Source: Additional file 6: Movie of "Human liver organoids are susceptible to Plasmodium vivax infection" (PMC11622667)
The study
The authors build liver organoids from human induced pluripotent stem cells, expose them to cryopreserved P. vivax sporozoites (the stage that enters the liver), and test whether the organoids can serve as a model of liver-stage malaria.

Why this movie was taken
It is a check on the state of the sporozoites after thawing, before their use with organoids. Thawed sporozoites were put in RPMI medium with 3% bovine serum albumin to activate them and placed in an imaging dish; no organoid is part of this assay. Six sporozoites were recorded and one representative is shown. Imaging is by holotomographic microscope (Tomocube HT-2H); no fluorescent marker is mentioned, and the image is greyscale, labelled "XY Plane". Single panel. One image every 3 s; the printed clock runs from 0 to 1 min 24 s (frames 1 to 29 of a numbered 61) in the usable part. Scale bar 2 µm. The paper does not identify other objects in the field.

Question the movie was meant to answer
What does a sporozoite do after thawing and activation, and does its position or shape change over time?

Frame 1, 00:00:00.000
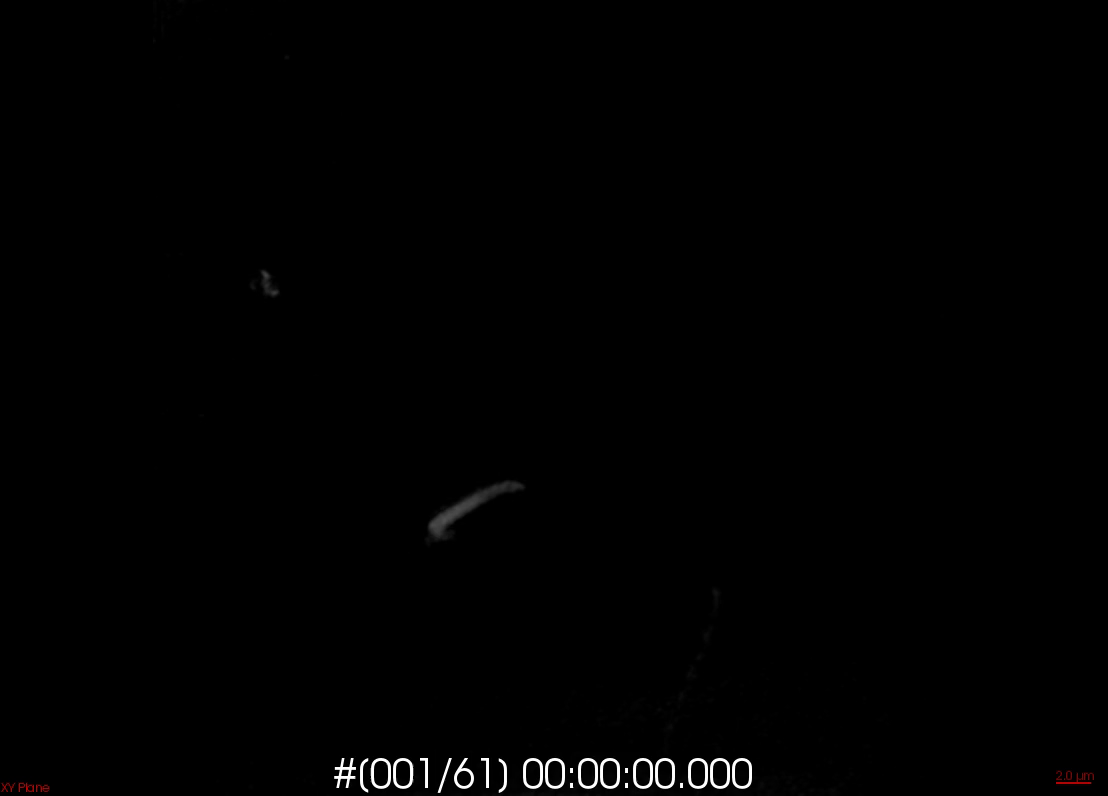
The cell is a single *P. vivax* sporozoite, the stage a mosquito injects into skin and which must travel to the liver and enter a hepatocyte. From other work on *Plasmodium*, sporozoites are polarised, crescent-shaped cells stiffened by microtubules beneath the pellicle. They move without cilia or pseudopods: adhesins of the TRAP family, secreted from apical micronemes, grip the substrate, and an actin-myosin motor under the plasma membrane drives them rearward so the cell glides forward. Albumin is known to trigger the calcium signalling and secretion that switch this on. The assay asks whether the machinery still works after freezing and thawing.

Here the sporozoite is an intact-looking, slender, gently bent rod, standing out without a label because its dense contents refract light more than the medium does. It spans roughly 6 µm, shorter than the 10 µm or so usual for sporozoites, so part of it may be tilted out of this plane. One end is broader, with a small hook or attached material, and the other tapers; I cannot yet say which is apical. A still frame cannot separate a gliding cell from an attached or dead one. The small clump and faint beaded line elsewhere are unidentified.

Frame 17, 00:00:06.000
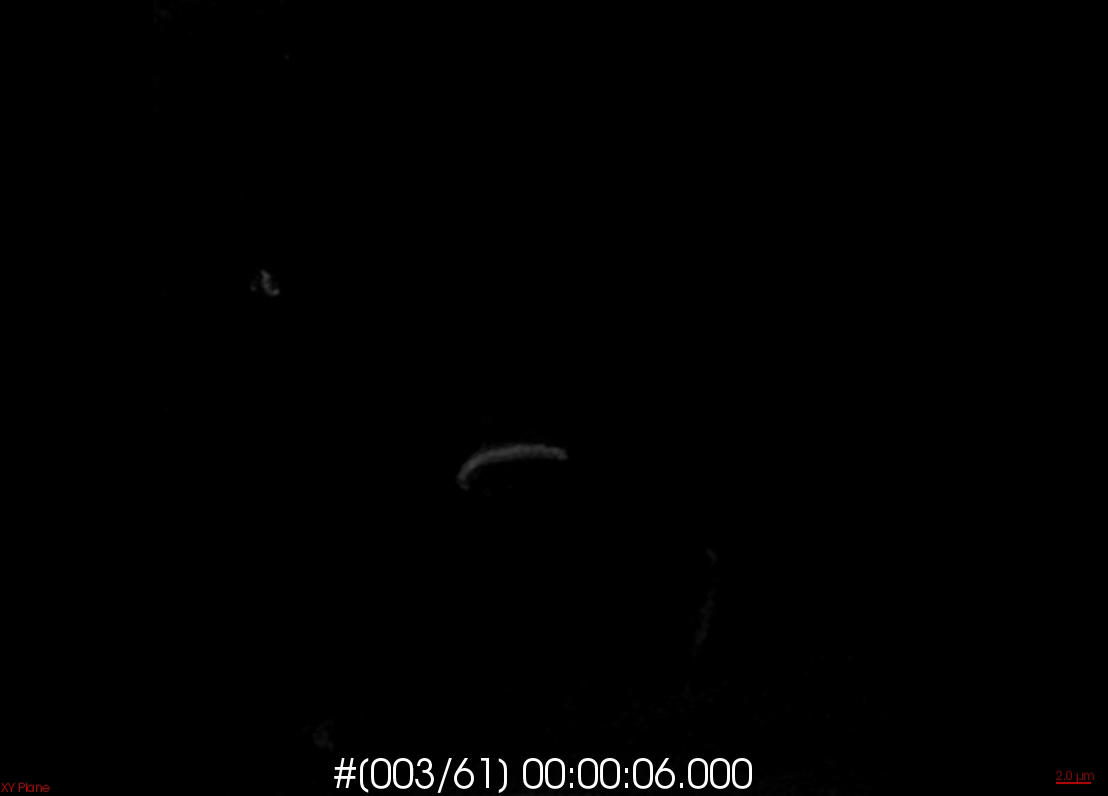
The sporozoite is not fixed in place: its middle shifts about 3.5 µm in 6 s, roughly 0.5 µm/s, while the small clump stays put, which rules out stage drift. In the first 3 s it advances mainly along its length, tapered end first, as gliding would produce. It then moves largely broadside, toward its convex side, which a motor pulling adhesins rearward does not readily explain. The cell may be pivoting on a small adhesion, as loosely attached sporozoites are known to do, or floating. The faint line also shifts the same way, so a current carrying unattached objects past a stuck clump remains possible.

The body also swings round and takes on a clearer arc as its broader end curves. This could be active flexing of the microtubule-supported pellicle, or a rigid crescent rolling to show its natural curve. Its slightly greater visible length favours some change in tilt. Motility is therefore suggested, not proven, and the apical end remains undetermined.

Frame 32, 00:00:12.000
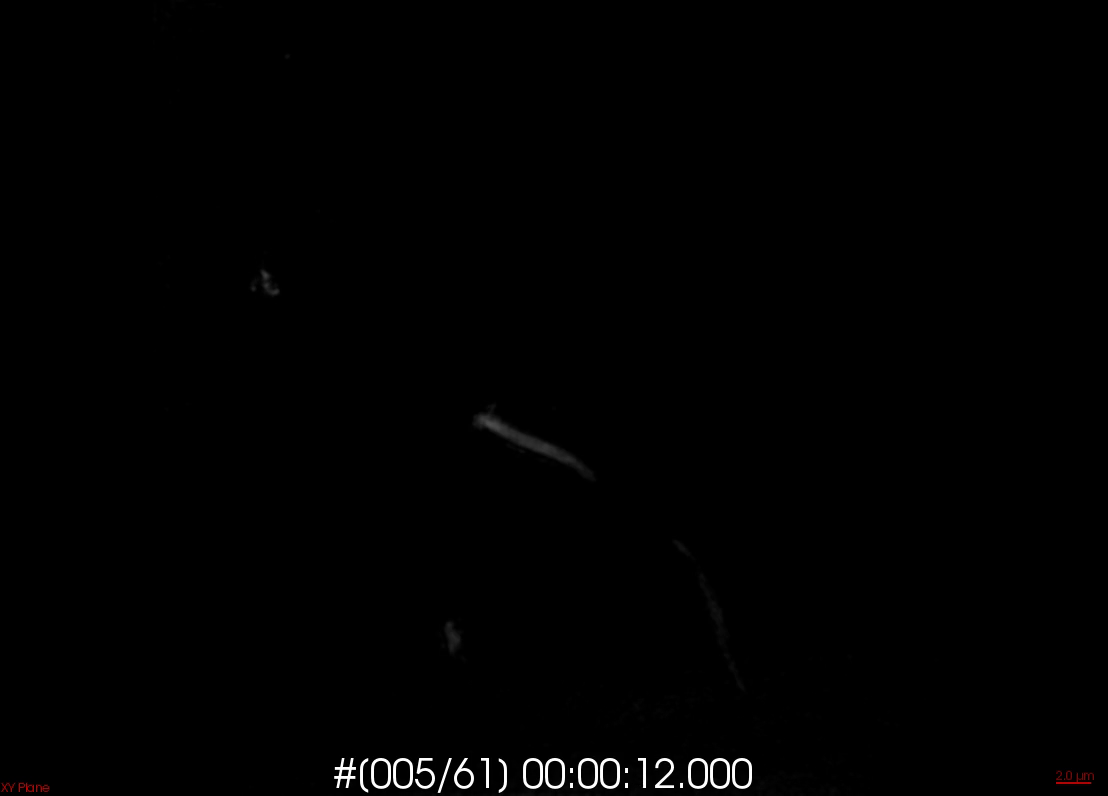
The sporozoite turns and straightens, and does little net travelling. In the first 3 s its ends swing in opposite directions by about 40° while its middle moves less than 1 µm, as if pivoting on a small central adhesion or turning freely in the medium. The turn then nearly stops, and the whole cell shifts at about 0.3 µm/s, mostly sideways with only a slight lead of the tapered end. That is not how gliding works, and it is far below the median 1.7 µm/s of *P. berghei* sporozoites circling in RPMI with albumin [PMC6498664].

The broad end's bend disappears, so it is not a fixed deformity. The pellicle may have flexed and relaxed, or a rigid crescent rolled edge-on; the slightly longer outline suggests tilt contributes.

A second, irregular clump crosses the medium steadily at about 1.5 µm/s, probably carried by flow, which strengthens the case for passive drift. The faint line turns the opposite way to the sporozoite, so a single uniform current cannot explain both. Heat could add to any flow: by my estimate it would jostle an unattached rod this size by about 1 µm and up to 20° in 3 s. Active motility remains unproven.

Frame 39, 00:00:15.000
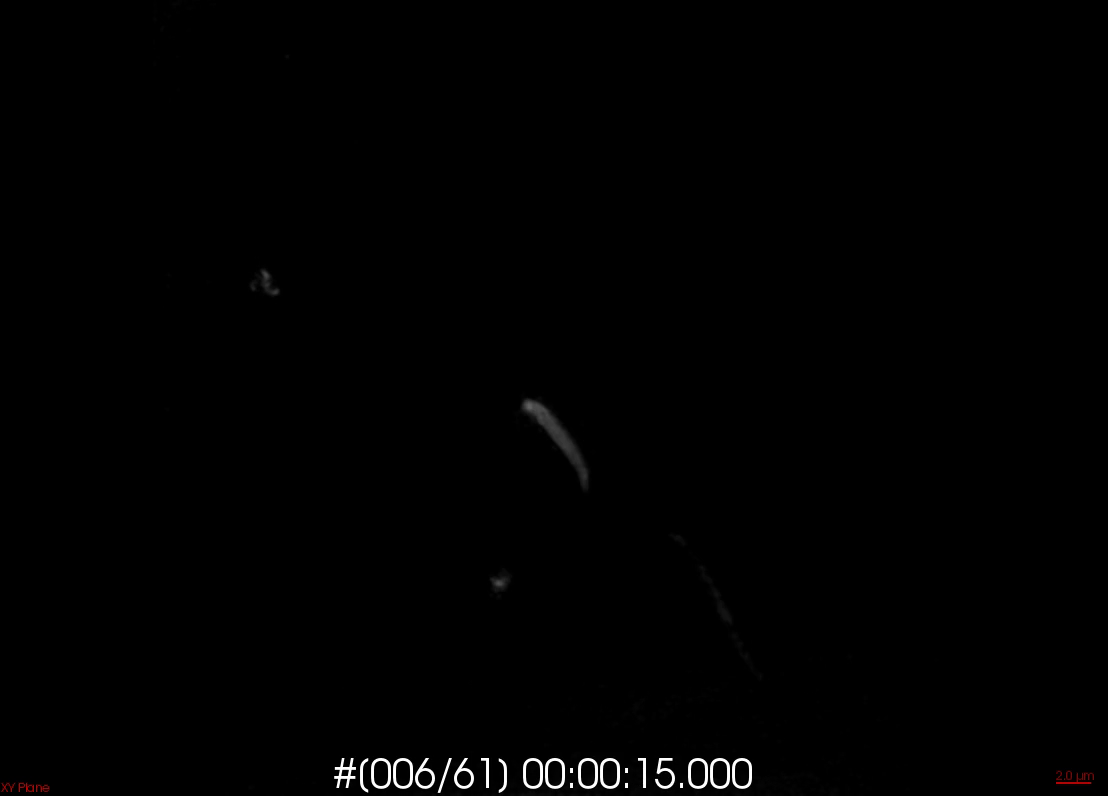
The sporozoite swings about its tapered end. The broad end sweeps roughly 3 µm while the tapered tip moves less than 1 µm, turning the cell by a further 25–30° in the same sense as before. This fits a brief adhesion near the tapered tip; *P. berghei* sporozoites are known to attach by one end and wave [PMC8557484]. The tapered tip gains no ground along the body axis, so this is not gliding.

The body again forms an arc, and its visible length falls from about 7.5 to just over 6 µm. Active flexing may contribute, but a microtubule-stiffened cell is unlikely to shorten that much, so probably it has also tilted or rolled out of the plane.

The drifting clump still travels at about 1.4 µm/s, and the broad end moves partly the same way. The faint line also turns a little, its far end moving more than its nearer one. I should correct my earlier point: one current acting on two tethered bodies could turn them oppositely, so motility remains unproven.

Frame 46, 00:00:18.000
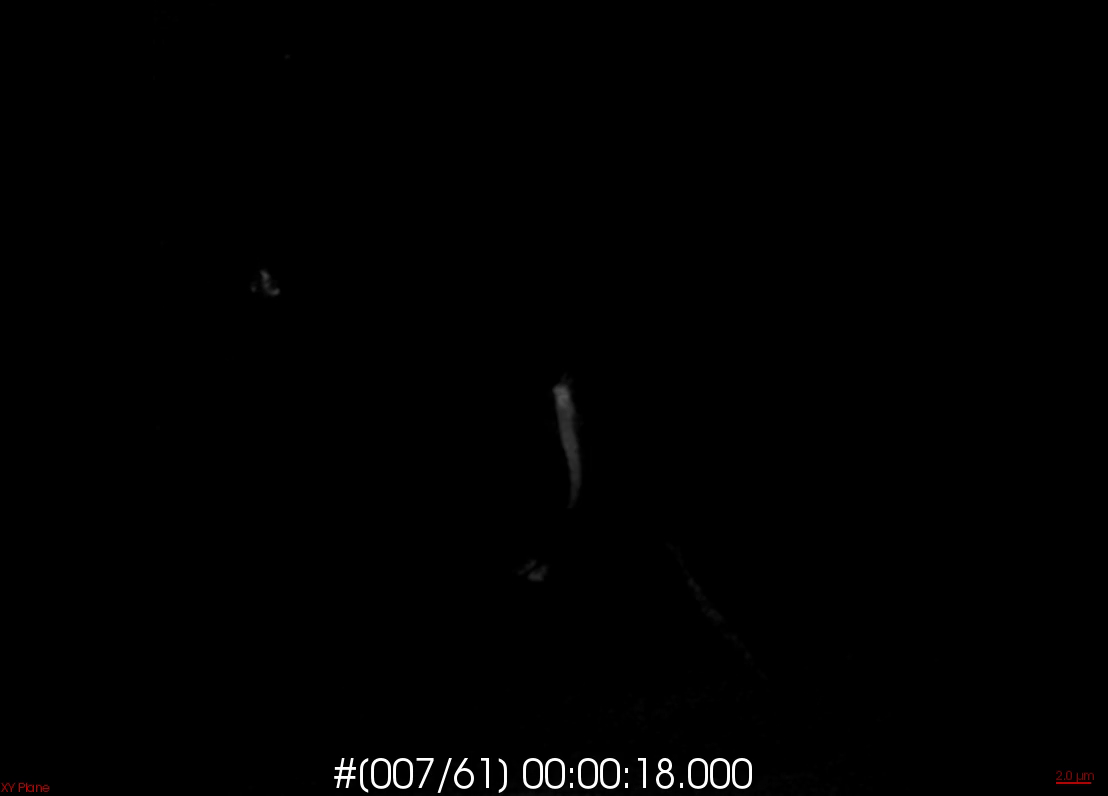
The sporozoite keeps turning at about 10° per second, in the same sense as before, but no longer around its tapered end. The broad end sweeps about 2.2 µm while the tapered tip moves about 1.3 µm roughly the opposite way, and the middle shifts only about 0.6 µm. The tip contact I proposed was therefore at most transient. The cell may have a contact nearer mid-body, or be turning freely; it is not gliding.

The broad half straightens, leaving the curve mainly toward the tapered tip, and visible length recovers to nearly 7 µm. Such reversible change argues against real shortening and fits a curved cell rolling or tilting, though pellicle flexing could contribute.

The drifting clump slows to about 0.7 µm/s, yet the sporozoite's turning does not. This weakly favours active movement, but the broad end moves almost parallel to the clump, as flow could produce. The faint line's middle moves the other way, so any flow is probably uneven.

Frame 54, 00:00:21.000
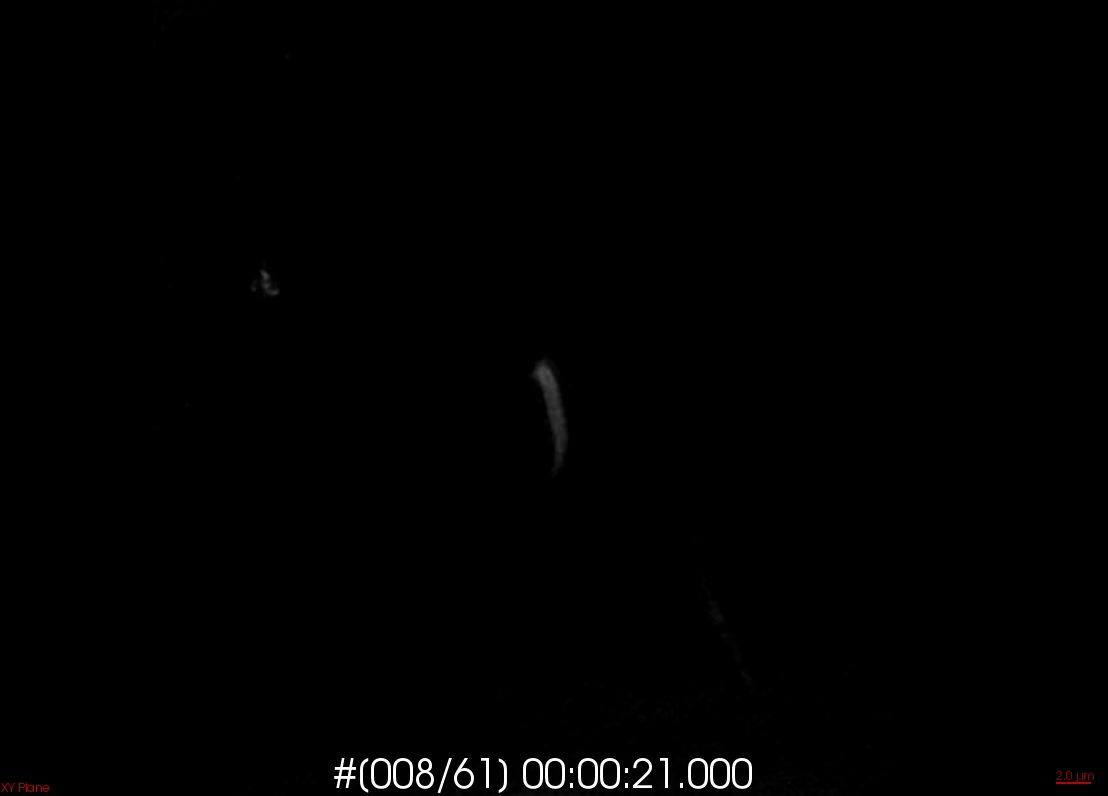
The sporozoite switches from turning to shifting. Its rotation almost stops, to about 2° in 3 s, while the whole cell moves roughly 1.5 µm, or 0.5 µm/s, mostly along its length with some sideways slip toward its concave side. Both ends move in nearly the same direction, so any mid-body contact has released or slid.

This is the most glide-like step since the start, but the broad end now leads, whereas the tapered end led before. Typical gliding keeps the apical end in front. In other *Plasmodium* sporozoites, back-and-forth patch gliding over a single adhesion is known and could explain the reversal, but so could drift.

The cell bows again and its outline shortens slightly to about 6 µm and softens, which fits tilt or rolling. The drifting clump has gone from view too far inside the field to have left sideways at its last speed, so it probably left the focal plane. The faint line moves the opposite way to the sporozoite, which argues against one uniform current but not against uneven flow.

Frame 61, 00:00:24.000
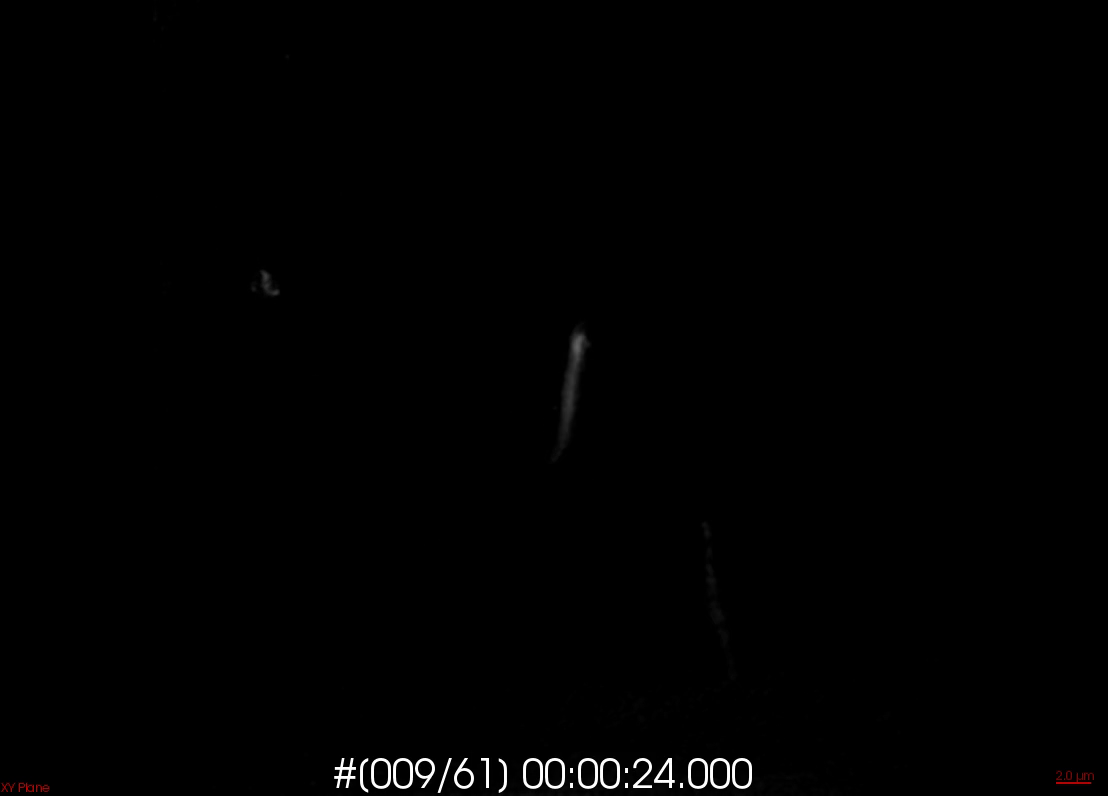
The sporozoite advances with its broad end leading for a second interval, now with a renewed turn. Its middle moves about 1.4 µm, roughly 0.5 µm/s, mostly lengthwise, while the body turns about 17°. The broad end sweeps nearly 3 µm and the tapered tip follows by less than 1 µm. Part of that difference is the visible length recovering to about 7 µm, probably because the body has levelled into the plane. The repeated lead makes forward gliding a little more plausible, but the sideways slip has reversed, and a curved, steady track has not appeared.

The bow has nearly straightened. The broad end's small hook now points to the opposite side, while the tapered tip still curves as before. A flat, rigid crescent rolling over would flip both ends together, so my earlier rolling account is too simple: the pellicle flexes, or the body is twisted in three dimensions.

The faint line turns in the same sense by about 10°, so shared flow remains possible.

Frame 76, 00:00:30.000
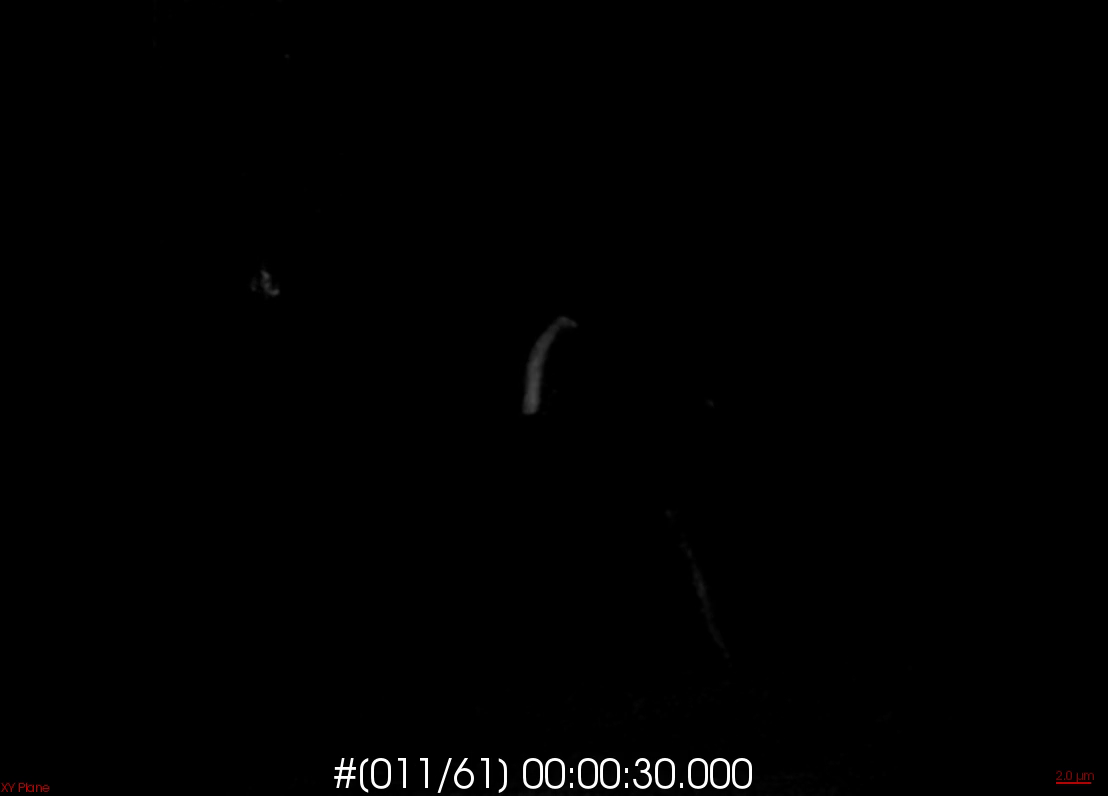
The sporozoite changes from a lengthwise shift to a mostly sideways one, and bows as it goes. In the first 3 s its middle advances about 1 µm, hooked end still leading. In the next 3 s that end stops advancing and the cell moves about 1.5 µm obliquely toward its convex side. Forward gliding has therefore not been sustained.

The body now forms one arc with the hook on its concave side, and its end-to-end span falls to about 5.5 µm. The trailing end, tapered before, now stops bluntly, so its tip has probably tilted out of this optical section. I should therefore correct my use of "broad" and "tapered": those widths depend partly on the section and cannot mark the apical end. Pellicle flexing may add to the curvature.

The faint line swings about 2 µm at its nearer end, the same way the sporozoite slips, while its far end barely moves, as if tethered. Shared flow remains plausible, but the line swings mainly in the first 3 s and the cell slips mainly later, so flow alone is not established.

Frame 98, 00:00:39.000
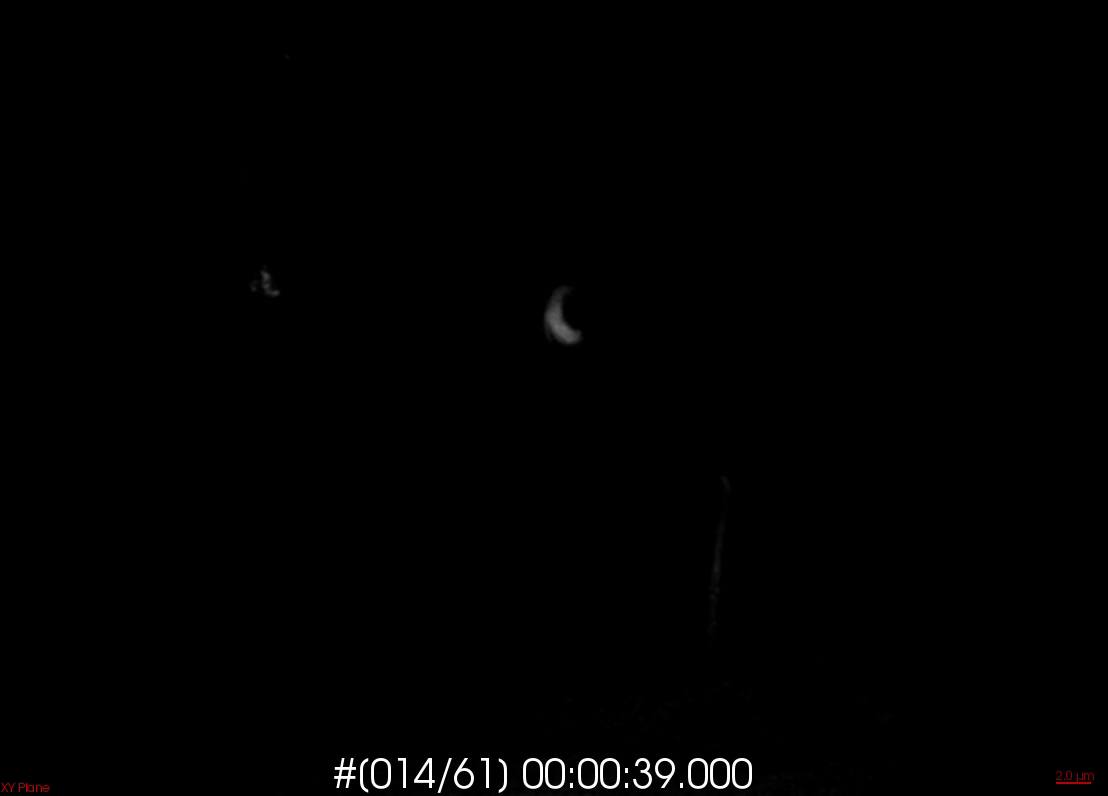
The sporozoite turns partly end-on while drifting, which foreshortens it sharply. Its end-to-end span stays near 5.5 µm for 3 s, then falls to about 5 and finally 3 µm, as the trailing end draws toward the hooked end and the body thickens and brightens. A microtubule-stiffened cell would not contract by half in 6 s, so its body has probably tipped along the optical axis. The final tight crescent may combine natural curvature, active bending and projection, so it is not proof of flexing.

The middle moves about 2.5 µm, mostly lengthwise with the hooked end ahead, at up to 0.4 µm/s. Yet the faint line shifts partly the same way, as does a speck that, if one object, travels at 1–1.6 µm/s. Flow therefore probably contributes to this advance, although sporozoite and line rotate in opposite senses. The line's far end now moves over 1 µm, so my tethering suggestion looks wrong.

